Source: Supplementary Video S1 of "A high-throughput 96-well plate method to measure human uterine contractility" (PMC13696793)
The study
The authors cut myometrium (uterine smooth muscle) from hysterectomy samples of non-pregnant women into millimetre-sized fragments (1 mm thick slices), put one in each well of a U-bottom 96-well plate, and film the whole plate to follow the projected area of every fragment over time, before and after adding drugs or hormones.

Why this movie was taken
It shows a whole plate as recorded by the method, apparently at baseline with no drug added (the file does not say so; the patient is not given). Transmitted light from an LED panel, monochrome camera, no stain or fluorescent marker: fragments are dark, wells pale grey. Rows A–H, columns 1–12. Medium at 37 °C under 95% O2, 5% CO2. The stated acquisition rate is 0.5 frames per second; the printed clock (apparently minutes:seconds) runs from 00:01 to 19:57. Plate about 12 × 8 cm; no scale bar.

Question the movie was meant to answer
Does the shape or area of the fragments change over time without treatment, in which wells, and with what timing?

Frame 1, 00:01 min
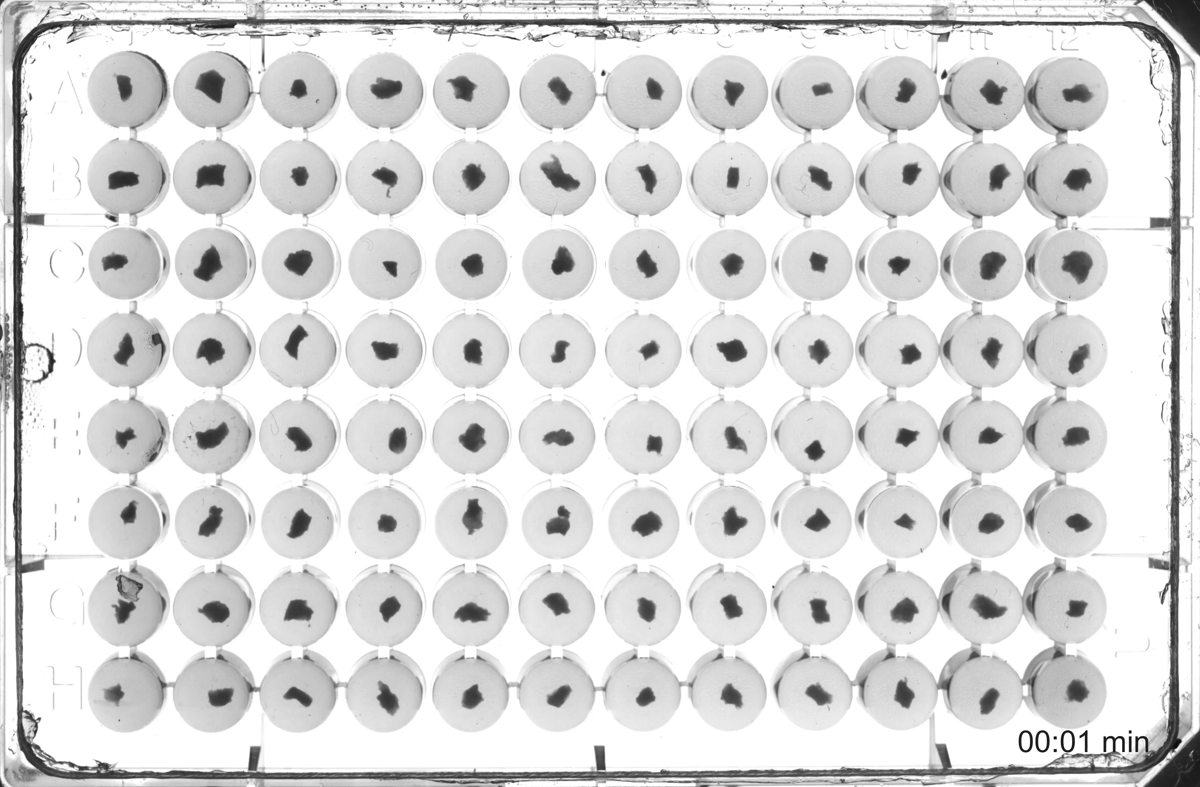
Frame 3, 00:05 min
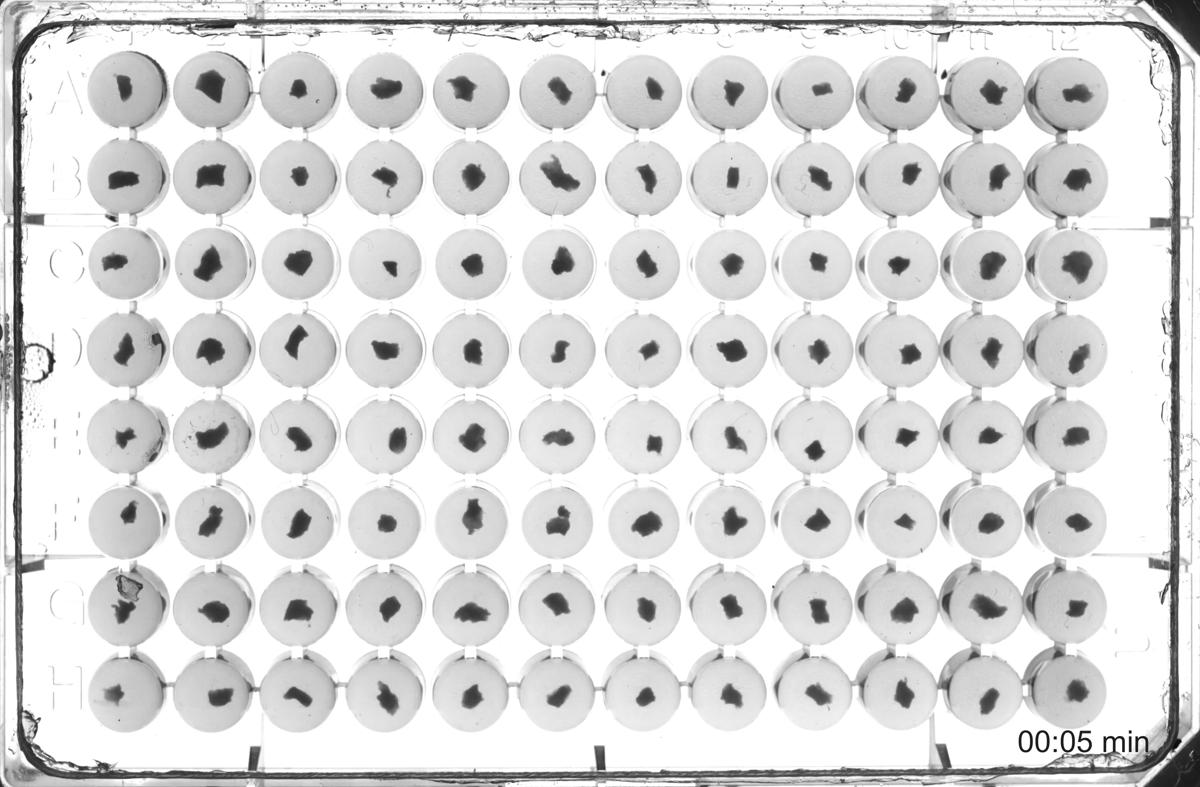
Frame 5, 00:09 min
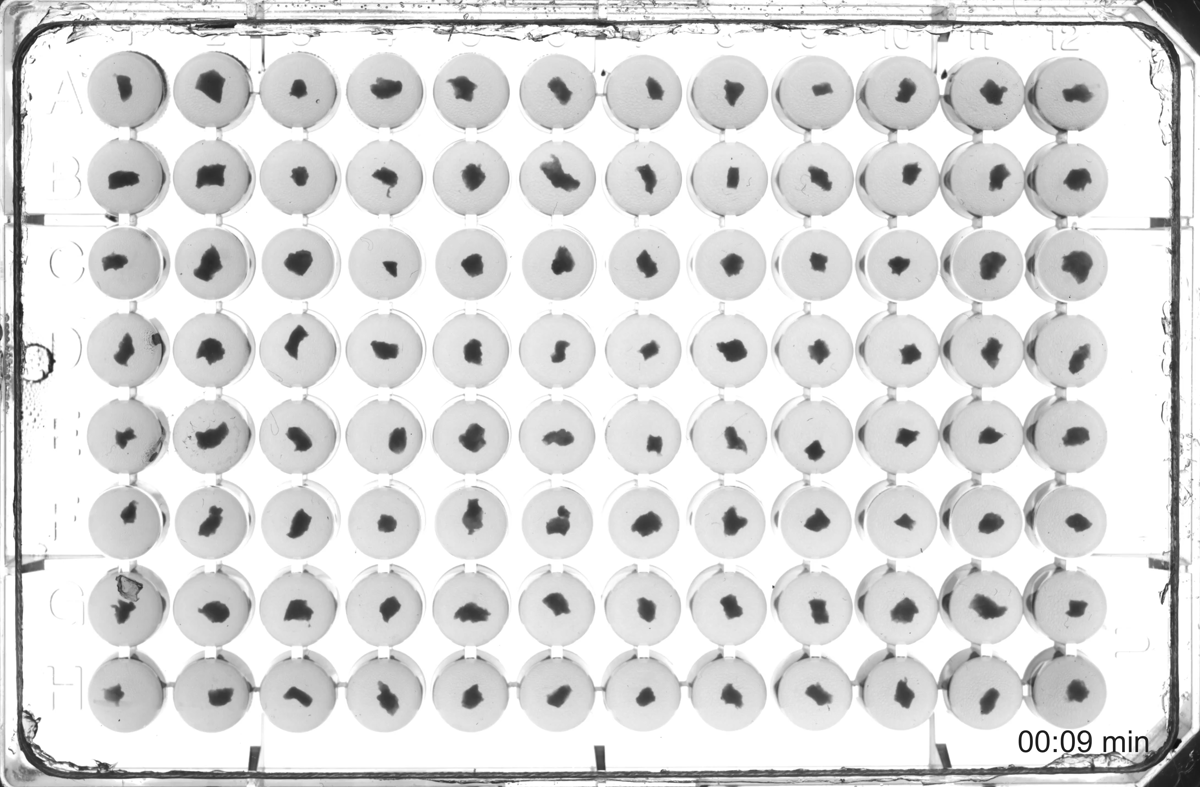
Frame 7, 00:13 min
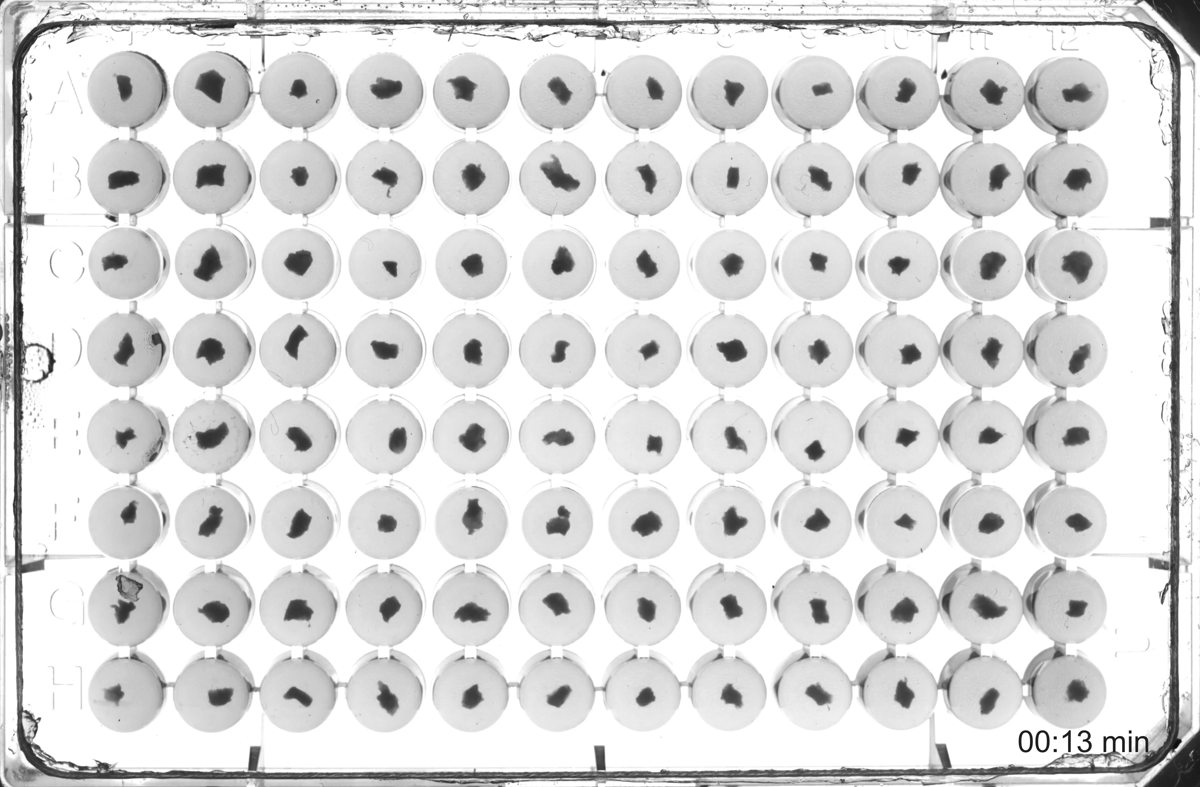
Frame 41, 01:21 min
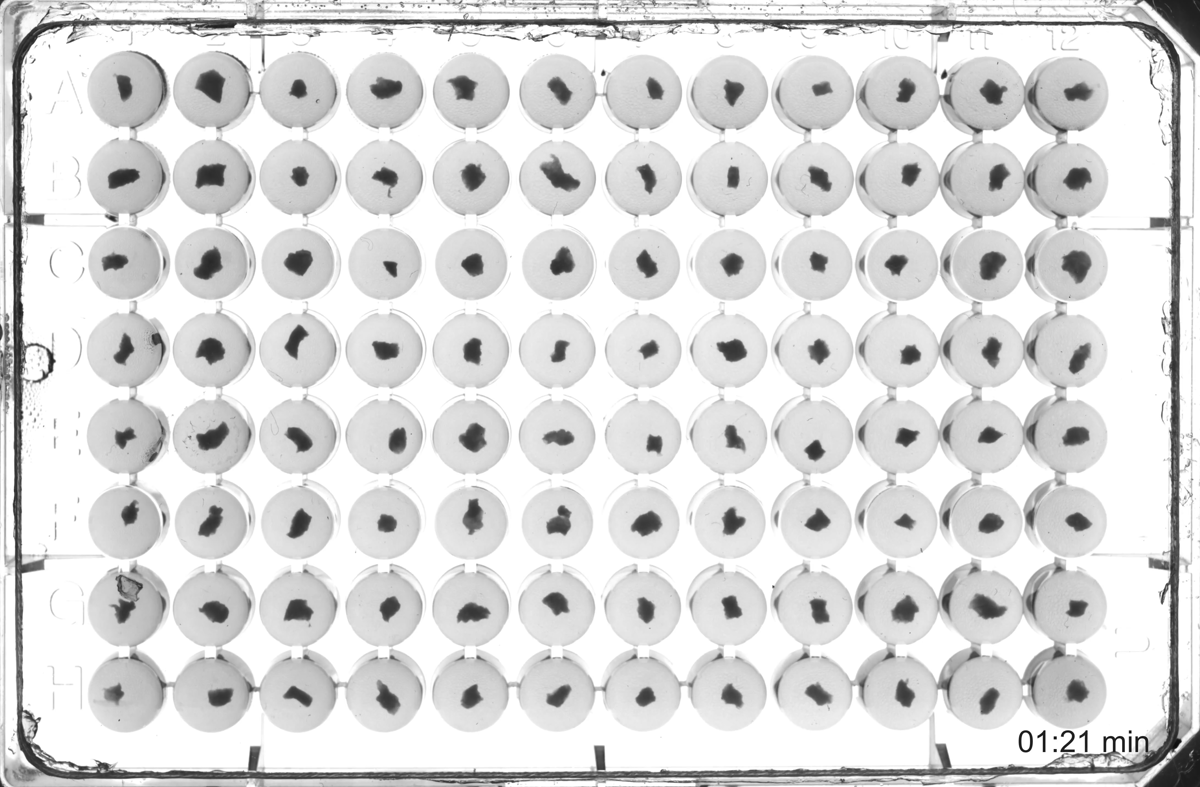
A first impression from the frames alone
Every fragment keeps its own steady period, with little variation within a piece and a large spread between pieces. Seen: the notes record three to about nine reversible cycles in every well. Successive intervals vary by about 4% in the 80 most regular pieces, while periods run from about 2 min 20 s (G12, F10) to more than 6 min (A2, G2, H3). Fragment size explains little of the spread. Known: myometrial rhythm is myogenic and the uterus appears to have no single distinct pacemaker region. Inference: the ability to pace seems to be present in every millimetre-scale piece, and a local property sets its speed, such as ion channel or gap junction expression, muscle fraction or layer of origin. A tissue whose pieces differ almost threefold when isolated would need strong coupling to act as one organ.

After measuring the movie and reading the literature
Neighbouring uterus pieces tend to beat at similar speeds
On one plate of human womb muscle all 96 small pieces contracted with their own fairly regular rhythm, from about 2.3 to 6.8 minutes per cycle, but the rhythms were not independent: in 49 of 75 pairs of neighbours within a plate column the periods differed by less than 20%, possibly because those pieces were cut from nearby places.

What cannot be tested comes first: nobody states where each piece was cut or the order of loading, and the only other movie appears to be well A2 of this plate. Everything below is one plate.

The first reader's observation holds. All 96 of 96 pieces of human myometrium contract repeatedly. Periods run from 140 to 408 s, median 223 s; the between-piece CV is 25%, the median within-piece CV 4.3%, and 89 of 96 wells stay below 10%. The first interval predicts the last (rho 0.90), size does not matter (rho 0.11), and pieces do not beat together. Area autocorrelation gives the same period in 93 of 96 wells.

Two results go against the wording. The rhythm is not quite steady: intervals shortened in 77 of 91 wells, median 6%, with no trend across the plate and more strongly in slow pieces; the cause is untested. And pieces are not independent. Vertical neighbours are alike (0.59), horizontal neighbours weakly (0.18). Periods agree within 20% in 49 of 75 vertical pairs, 36 of 77 horizontal pairs and 37% of random pairs. An isotropic smooth field rarely gives such a difference (p=0.001), and no single column produces it.

The likeliest reason is that vertical neighbours were often neighbours in the tissue. Strips from a full-wall block were chopped in series, and fragment area, set by the knife, is also similar only vertically at one-well distance. But the evidence is mixed: 9 of 12 columns are smoother than their own shuffles, 5 of 12 significantly; rows lean weakly the same way; column ends do not join the next column clearly (p=0.16); and agreement within 10% is not significantly better vertically. I give tissue origin 60%. A well environment remains possible, since the left columns are slower. Channels, gap junctions or layer are untested.

The source paper reports the rhythm, by caption plots 96 traces, and names heterogeneity and wall position; TTX spares and nifedipine abolishes contraction. Main figures could not be opened; all three supplement pages were. Distributed pacing is the view of a recent review, and isolated heart fragments keep regional rhythms. So the core is expected. New are the numbers and the similarity of neighbours. Organ-level coupling is not tested. Next: record cut order, load at random, and ask whether period follows tissue or well.

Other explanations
(1) Well environment (heat, oxygen, evaporation, medium). For: left-to-right trend (column rho -0.37; columns 1-2 median 276 s, columns 9-12 205 s) and weak horizontal similarity. Against: row and column explain 14% of variance, no edge effect (p=0.21), sharp local steps in places; 37 +/- 1 C reported, too little for a 2.9-fold range (inference). No well-level environment was measured. 0.2 as main cause.
(2) Handling order or time since cutting. For: could act along columns; shared speeding. Against: the drift is 6% against a 24% spread, and shows no trend with column (rho -0.07) or row (-0.07). 0.1.
(3) Cutting damage or amount of viable muscle. For: slice thickness matters; period rises with amplitude (rho 0.50), which may only reflect longer recovery. Against: no area effect. Not separable from tissue origin. About 0.1.
(4) Cross-talk between wells. Against: onsets uncorrelated. <0.02.
(5) Detection artefact. Against: two signals agree in 93/96 wells; the vertical pattern holds for first (0.54) and last (0.56) intervals and clean wells. <0.02.

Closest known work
Nearest: PMC13696793 (source, opened): same rhythms; heterogeneity within a uterus and wall position already proposed. Left as new: numbers for period within and between pieces, and similarity of neighbouring wells.
PMC7552607 (opened, passages): chick heart fragments keep region-specific beat intervals when isolated; same kind, other organ.
PMC13134432 (opened, passages): review; no fixed pacemaker in human myometrium; no period map of pieces seen.
PMC4503816 (opened, passages): 0.2 mm human myometrium slices contract spontaneously; no comparison of serial slices seen.
PMC5841565 (opened, passages): strips contract spontaneously and stay stable over 6 h; no spatial map seen.
PMC4199482 (opened, passages): model of a uterus made of many regions; not isolated pieces.
PMC3730699: could not be opened; title only.

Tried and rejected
Size, elongation and edge as predictors of period: none; tissue darkness (rho -0.22) and well grey level (-0.26): weak. Entrainment between wells: none. Amplitude: no significant similarity between adjacent wells. Serpentine loading: step 0.360, against 0.281 for random pairs. Raster loading: p=0.16. Neighbours within 10%: p=0.08. Speeding is not spatially organised (vertical p=0.54, horizontal p=0.08) but is stronger in slower wells (rho -0.34, p=0.001), not explained. First event detection miscounted B2, F7 and H8 and was replaced. A check failed; checks stopped on script errors (a check after printing the cited results).

